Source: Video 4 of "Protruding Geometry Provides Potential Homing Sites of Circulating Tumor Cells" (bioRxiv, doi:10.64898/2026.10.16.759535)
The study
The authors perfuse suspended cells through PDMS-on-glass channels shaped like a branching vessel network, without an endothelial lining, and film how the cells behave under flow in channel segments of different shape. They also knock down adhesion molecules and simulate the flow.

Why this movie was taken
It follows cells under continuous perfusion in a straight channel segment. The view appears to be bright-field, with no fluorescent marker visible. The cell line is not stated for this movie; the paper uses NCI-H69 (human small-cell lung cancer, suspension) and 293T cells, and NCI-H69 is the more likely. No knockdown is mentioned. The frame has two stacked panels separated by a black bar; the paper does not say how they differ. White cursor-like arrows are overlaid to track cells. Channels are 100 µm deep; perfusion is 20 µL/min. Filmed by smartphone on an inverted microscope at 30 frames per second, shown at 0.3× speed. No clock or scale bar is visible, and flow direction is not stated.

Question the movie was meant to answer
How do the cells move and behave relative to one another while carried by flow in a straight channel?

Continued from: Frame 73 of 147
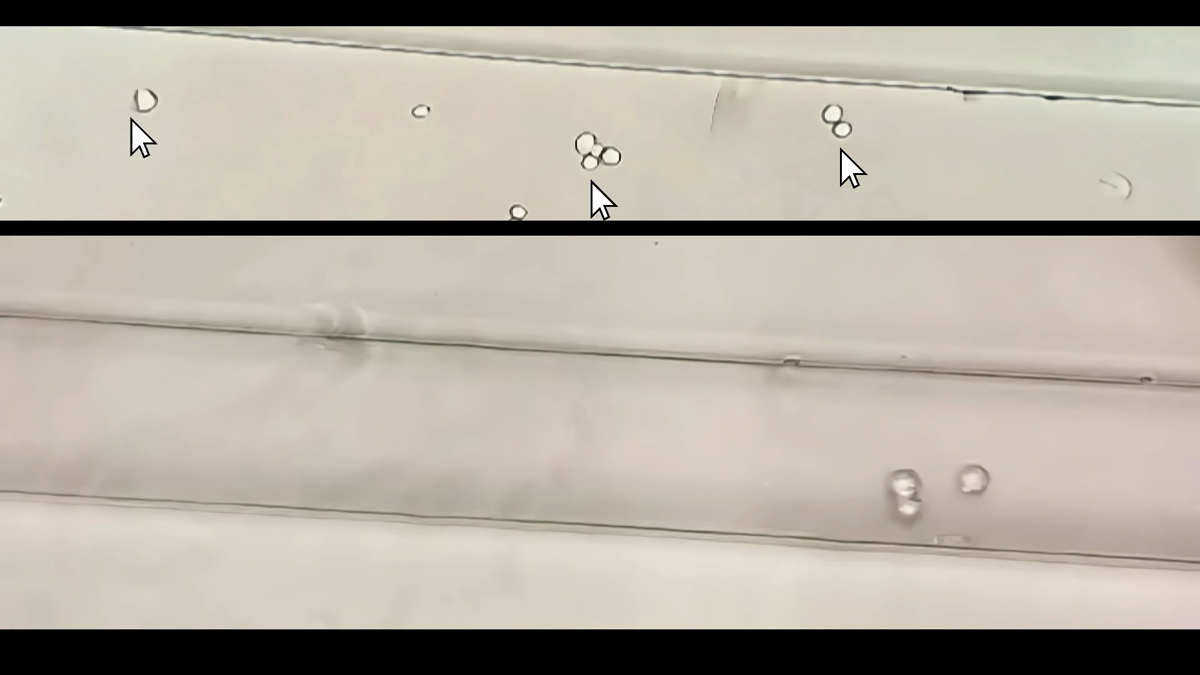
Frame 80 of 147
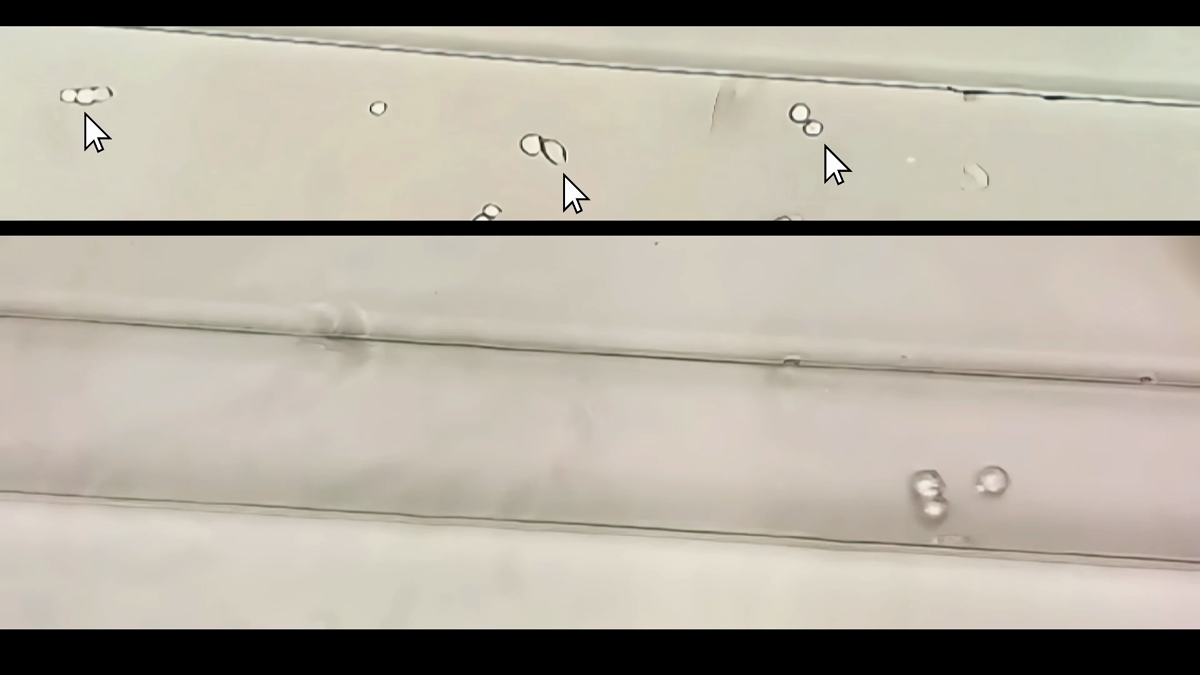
The triplet comes out of its end-on orientation with all three cells still joined, the clearest sign yet that shear tumbles groups through the channel depth without breaking them. Its compact outline first lengthens, then resolves into a flow-aligned three-cell chain. This supports the earlier stacking interpretation. The end cell now leading looks the smaller, as at the start of the movie, so the chain has perhaps reversed again, though its blurred rear leaves this uncertain. The triplet also draws ahead of the lone cell, perhaps because tipping put some cells into faster fluid.

The four-cell cluster keeps all its outlines at first, then shows only a round leader and an elongated, pale rear body; the upper panel skips a picture here, so the change need not be abrupt. No freed neighbour appears, so the cells have probably pivoted to overlap in depth, as the triplet's had. The near-wall doublet turns further with its wall-side cell leading, and its narrow contact holds. A pale fragment travels far faster than the groups and remains separate.

In the lower panel the doublet is slightly past crosswise, still paired and gaining a little on the single cell, whose small body now stands out on its trailing side.

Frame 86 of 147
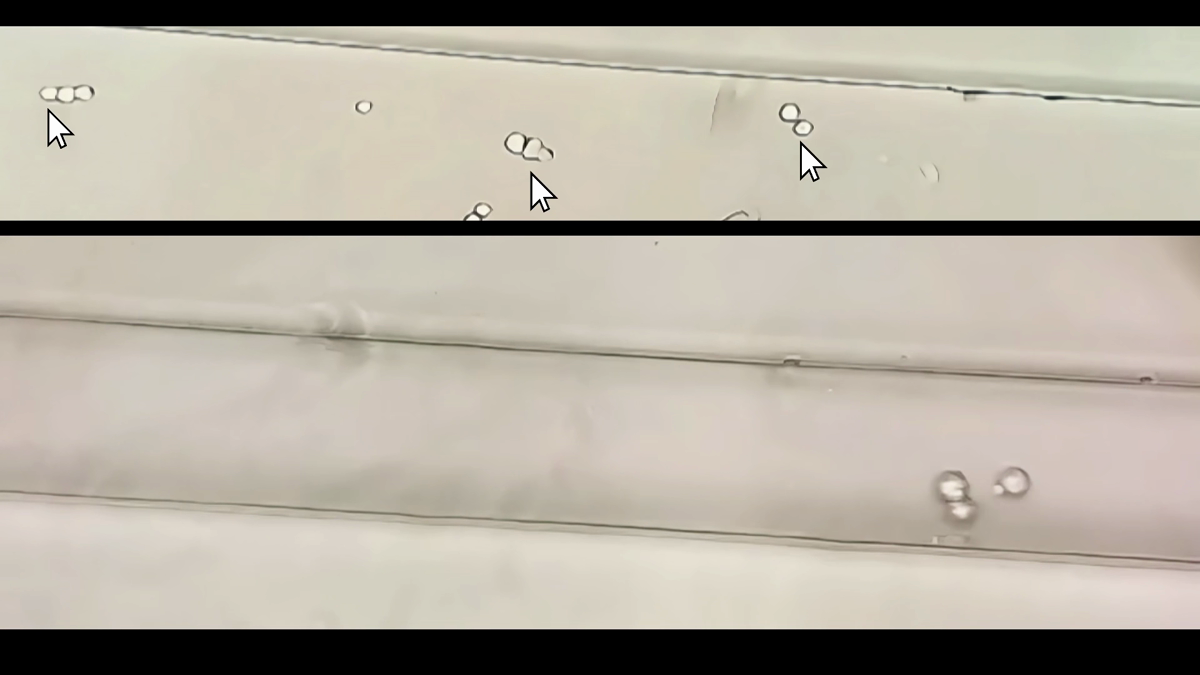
Shear brings the hidden members of the four-cell cluster back into view, which supports overlap rather than loss. Its rear body resolves into a middle cell and a small trailing cell, both touching the round leader; the fourth cell is probably still overlapped. The triplet straightens into a clear, flow-aligned three-cell chain and keeps drawing slightly ahead of the lone cell, so its contacts have outlasted the tipping. Its leading end cell now looks clearly smaller than its trailing one, the reverse of its mid-movie order, so the chain has probably tumbled end over end a second time. The near-wall doublet barely turns, and its narrow contact holds.

At the side farthest from the visible wall, a pale, irregular body just entering view covers about five times the distance of the slow cell there. That cell now looks like a pair, probably because the panel edge had cut off its partner rather than because it captured one. Since both bodies lie at a similar lateral position, depth probably sets much of their speed.

In the lower panel, the single cell's small body protrudes further on its trailing side, so the cell has rotated with the body attached. The doublet turns slightly further past crosswise and still does not touch it.

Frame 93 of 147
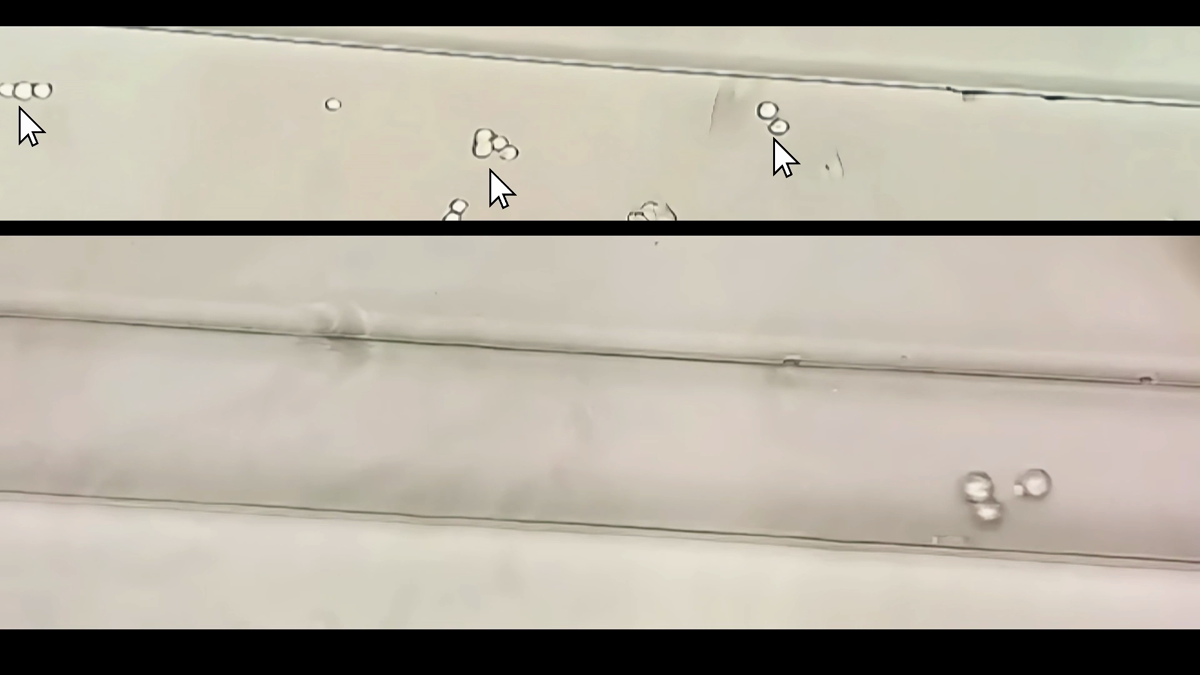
The four-cell cluster unfolds again with its contacts intact, supporting the view that shear hides and reveals joined cells rather than removing them. Its round leader widens crosswise into a two-lobed front, probably two overlapping cells. A small middle cell and a trailing cell follow, so all four members are again accounted for.

The triplet stays flow-aligned and pulls further ahead of the lone cell as its leader begins to leave view. The near-wall doublet pauses or slightly reverses its turn: the cell farther from the wall gains a little, as the side-wall gradient predicts. The change is small, and the narrow contact holds.

Farthest from the visible wall, a pale body at the panel edge now shows several outlines, probably a larger loose aggregate. It travels three to four times as far as the slow pair ahead, so group size alone does not set speed. It closes their gap without contact.

In the lower panel the doublet keeps its orientation and gains more clearly on the single cell, but does not touch it.

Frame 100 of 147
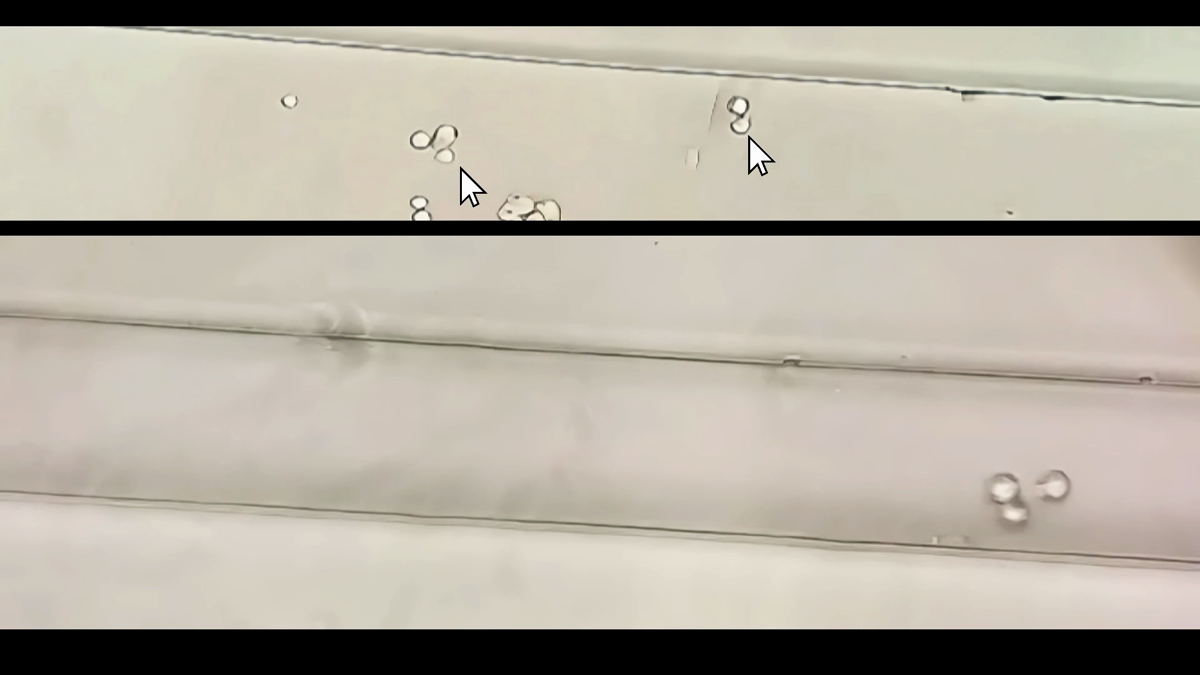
Shear again pivots the four-cell cluster as a set of hinged cells. Its two-lobed front first tilts, then one lobe moves out as a round leader while the other settles into an elongated body behind it, probably overlapping the middle cell. The former trailing cell comes up alongside on the side away from the visible wall. The parts stay in contact and no cell is seen leaving, which again favors flexible adhesion.

The near-wall doublet now clearly reverses its turn, returning almost to crosswise as the cell farther from the wall catches up. The side-wall gradient could do this alone, but swinging both ways about crosswise also fits a wobbling orbit in shear across the depth, as known for elongated bodies. The slow pair likewise turns crosswise, and the large aggregate closes on it at about three times its speed without contact.

The triplet leaves view with no sign of breakup. In the lower panel the doublet holds its orientation and gains slightly on the single cell, whose small body becomes less distinct, perhaps through rotation.

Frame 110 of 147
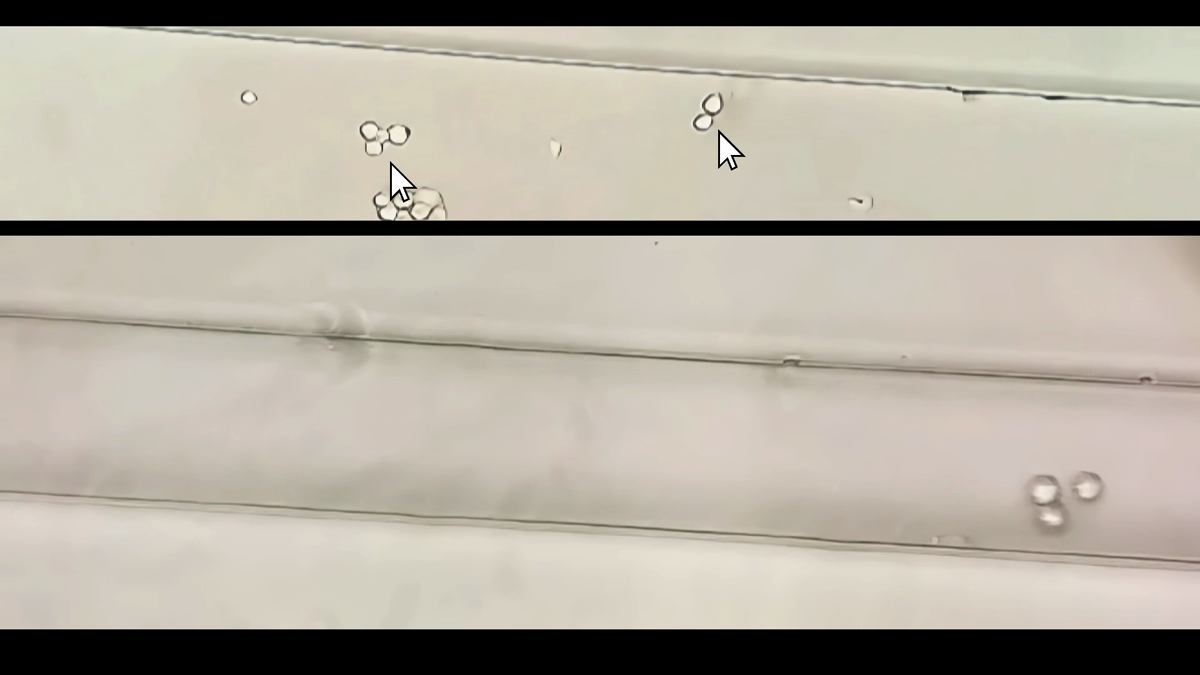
A possible encounter now begins: the fast large aggregate catches the slow pair farthest from the visible wall, travelling about three times as far. Late in the interval their outlines meet or overlap. They could be passing at different depths, so adhesion is not shown; if they bind, the pair should take up a shared speed with the aggregate. Pale bodies elsewhere travel faster still.

The four-cell cluster keeps pivoting: the cell farthest from the wall advances from beneath the rear body to beneath the leader. The elongated rear body then resolves into a rounded cell and a small middle one, so all four are again accounted for, apparently joined.

The near-wall doublet swings past crosswise, its cell farther from the wall now leading as the side-wall gradient predicts, and contact holds. The lower-panel doublet likewise turns slightly back toward crosswise as its mid-channel cell gains. It visibly narrows the gap to the single cell, whose small body is no longer distinct, still without touching.

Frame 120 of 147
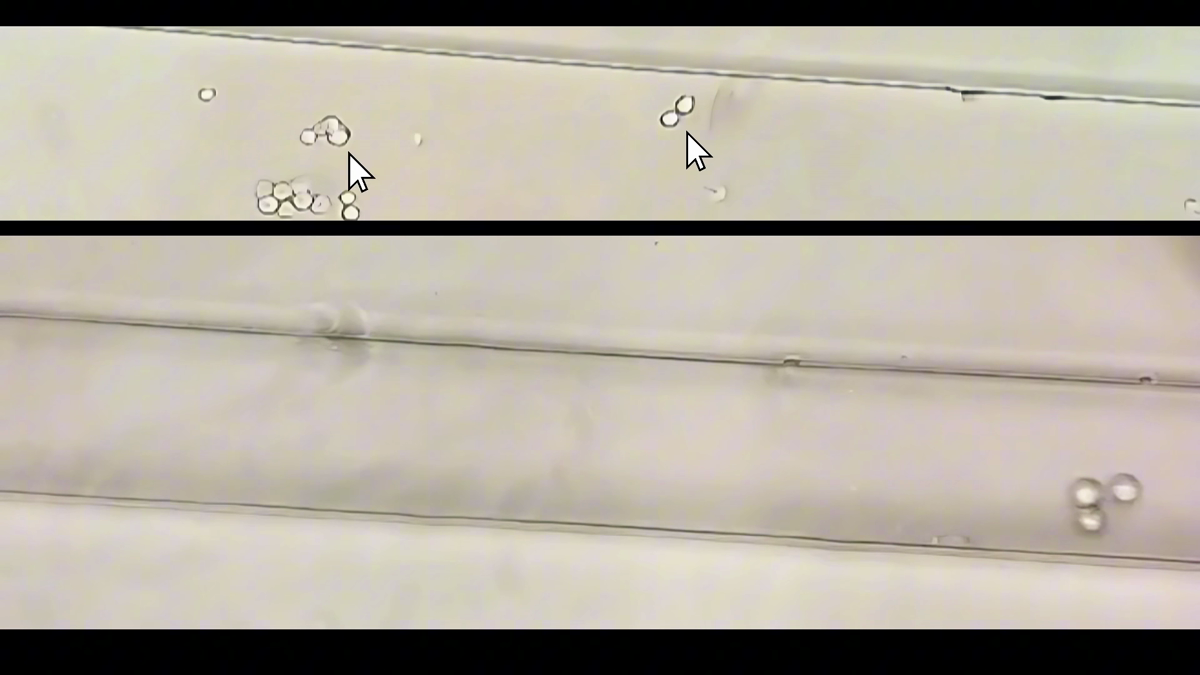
The large aggregate and the slow pair pass each other without binding, which settles the encounter left open earlier. Their outlines overlap, then separate: the aggregate emerges ahead after travelling three to four times as far, while the pair trails just behind it, intact and crosswise. A bond should have made them share a speed, so they probably passed at different depths. The aggregate, at least seven cells, lengthens along the flow but stays together, so existing contacts outlast shear while a brief pass forms no lasting new ones.

The four-cell cluster refolds late in the interval. A small cell, probably the one on the side away from the visible wall, now leads, and the others form an arch and partly overlapping rear, still joined. All upper-panel cells jump forward together then, so this apparent suddenness is probably uneven playback.

The near-wall doublet tilts further, its cell away from the wall leading. In the lower panel the doublet returns nearly to crosswise and gains slightly on the single cell, still without contact.

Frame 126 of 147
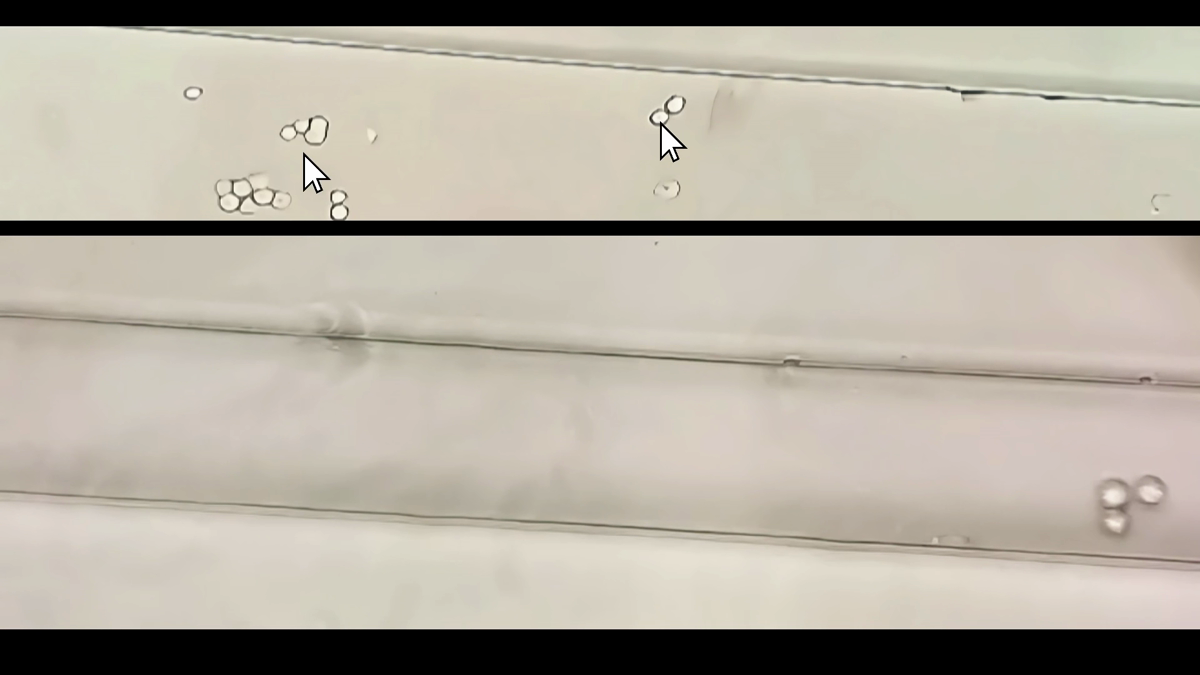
The aggregate and the slow pair now separate fully, confirming that their pass formed no lasting bond. The aggregate travels about four times as far as the pair, opening a clear gap, and keeps almost the same cell arrangement. Its established contacts therefore hold at higher speed, while a brief overlap, probably at different depths, was not enough for capture.

The four-cell cluster pivots again: its arch flattens into a leading cell, a small middle cell and a broad rear body, probably the other two cells side by side and partly overlapping. All four are accounted for and joined, again fitting hinge-like adhesion. The change appears in one step because the upper panel stalls and then jumps, so it says nothing about pivoting speed. The cluster gains slightly on the lone cell.

The near-wall doublet holds its tilt and contact. In the lower panel, the doublet and single cell advance almost equally, close but not visibly bonded.

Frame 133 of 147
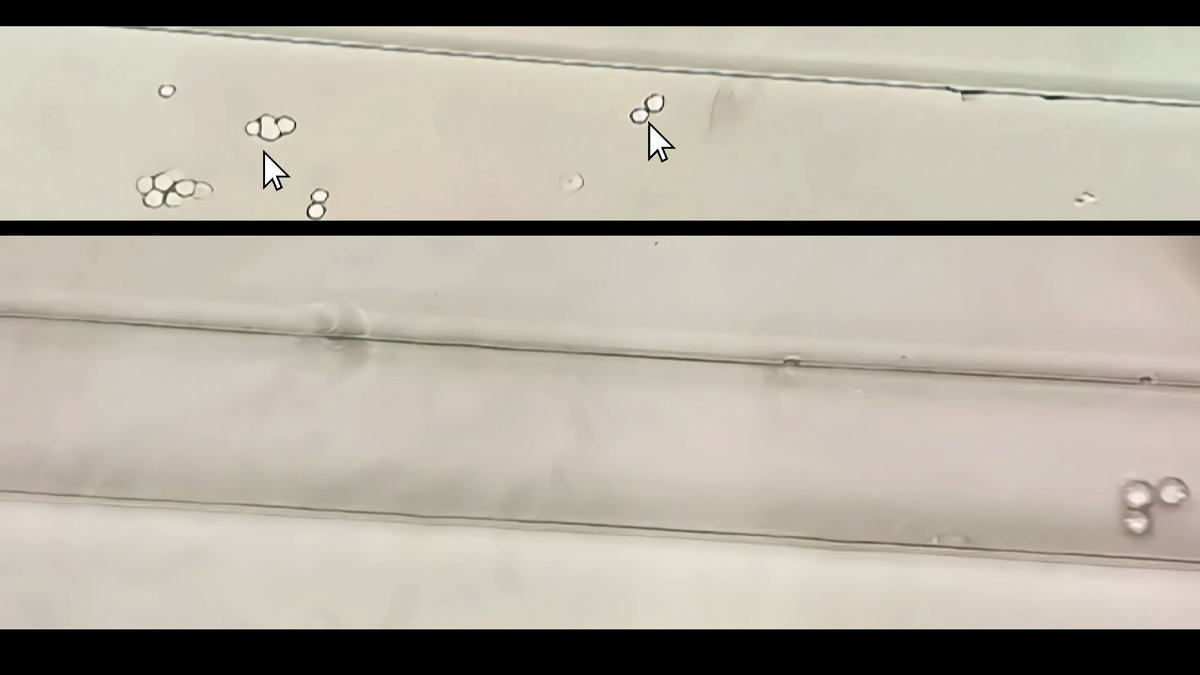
The four-cell cluster pivots again without shedding a member, which further favors adhesive contacts that act as hinges under shear. Its broad rear body rearranges so that one rounded cell now trails. The small middle cell is no longer distinct, and has probably overlapped with the remaining neighbour to give a single wide middle body. Only three outlines are clear, so the fourth cell is inferred.

A pale fragment that followed the cluster is also no longer visible. At the speed of other pale bodies, it would have just reached the cluster, so it may be hidden above or below it. Capture cannot be claimed unless it stays.

The large aggregate again travels almost four times as far as the slow pair and keeps its arrangement, while the pair tilts slightly. The cluster gains on the lone cell, and the near-wall doublet holds its tilt. In the lower panel the doublet gains only marginally on the single cell, with no visible bond. The single cell's small body reappears on its leading side, where it last stood around frame 60, so the cell keeps rolling even this close to the doublet.

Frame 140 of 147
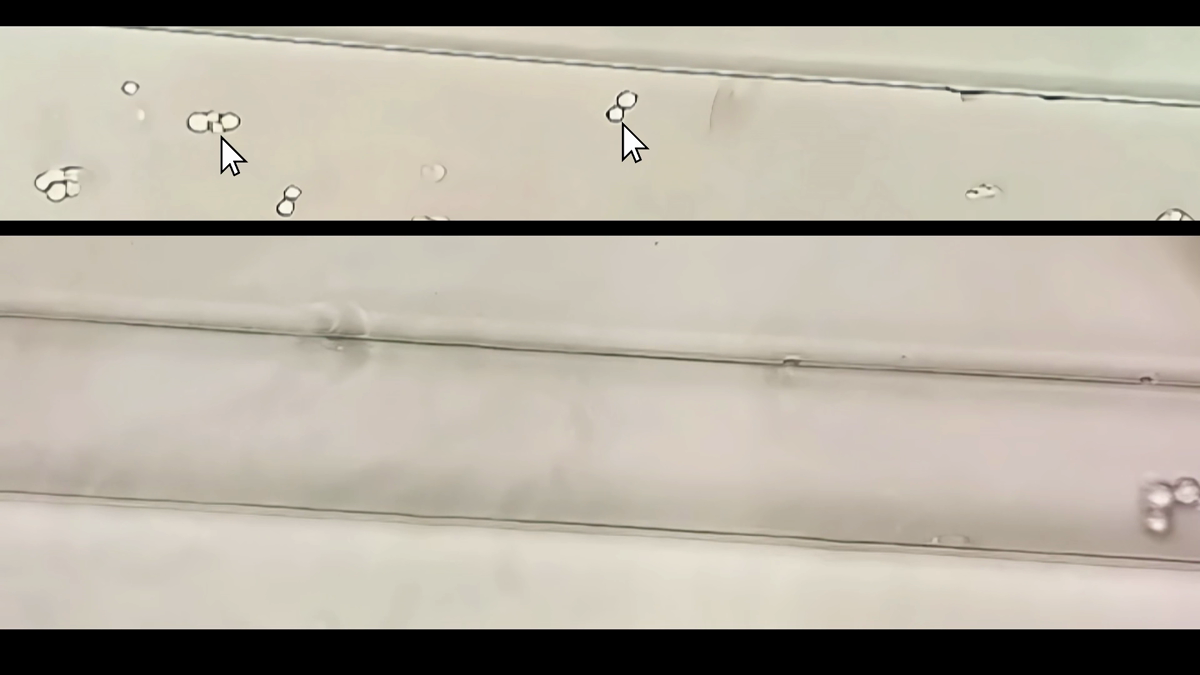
The two groups in the lower panel are now close to colliding. The doublet advances more than the single cell, and their outlines meet or nearly meet as the single cell reaches the edge of view. This is the closest approach so far and slow enough to allow prolonged contact, but without later shared motion it does not show a bond.

In the upper panel, a pale fragment appears ahead of the four-cell cluster. It is probably the one thought hidden there, since its implied travel matches another pale cell's, so it passed without capture. The cluster first merges into an angular front and a round rear cell. It then reopens with two small outlines between a wide leader and the trailing cell, supporting four joined members.

The large aggregate shortens and its pale trailing cell stops being distinct. With no cell visible behind it, turning in depth is likelier than loss, though blurred rear outlines leave this uncertain. The slow pair tilts, with its cell farther from the visible wall leading.

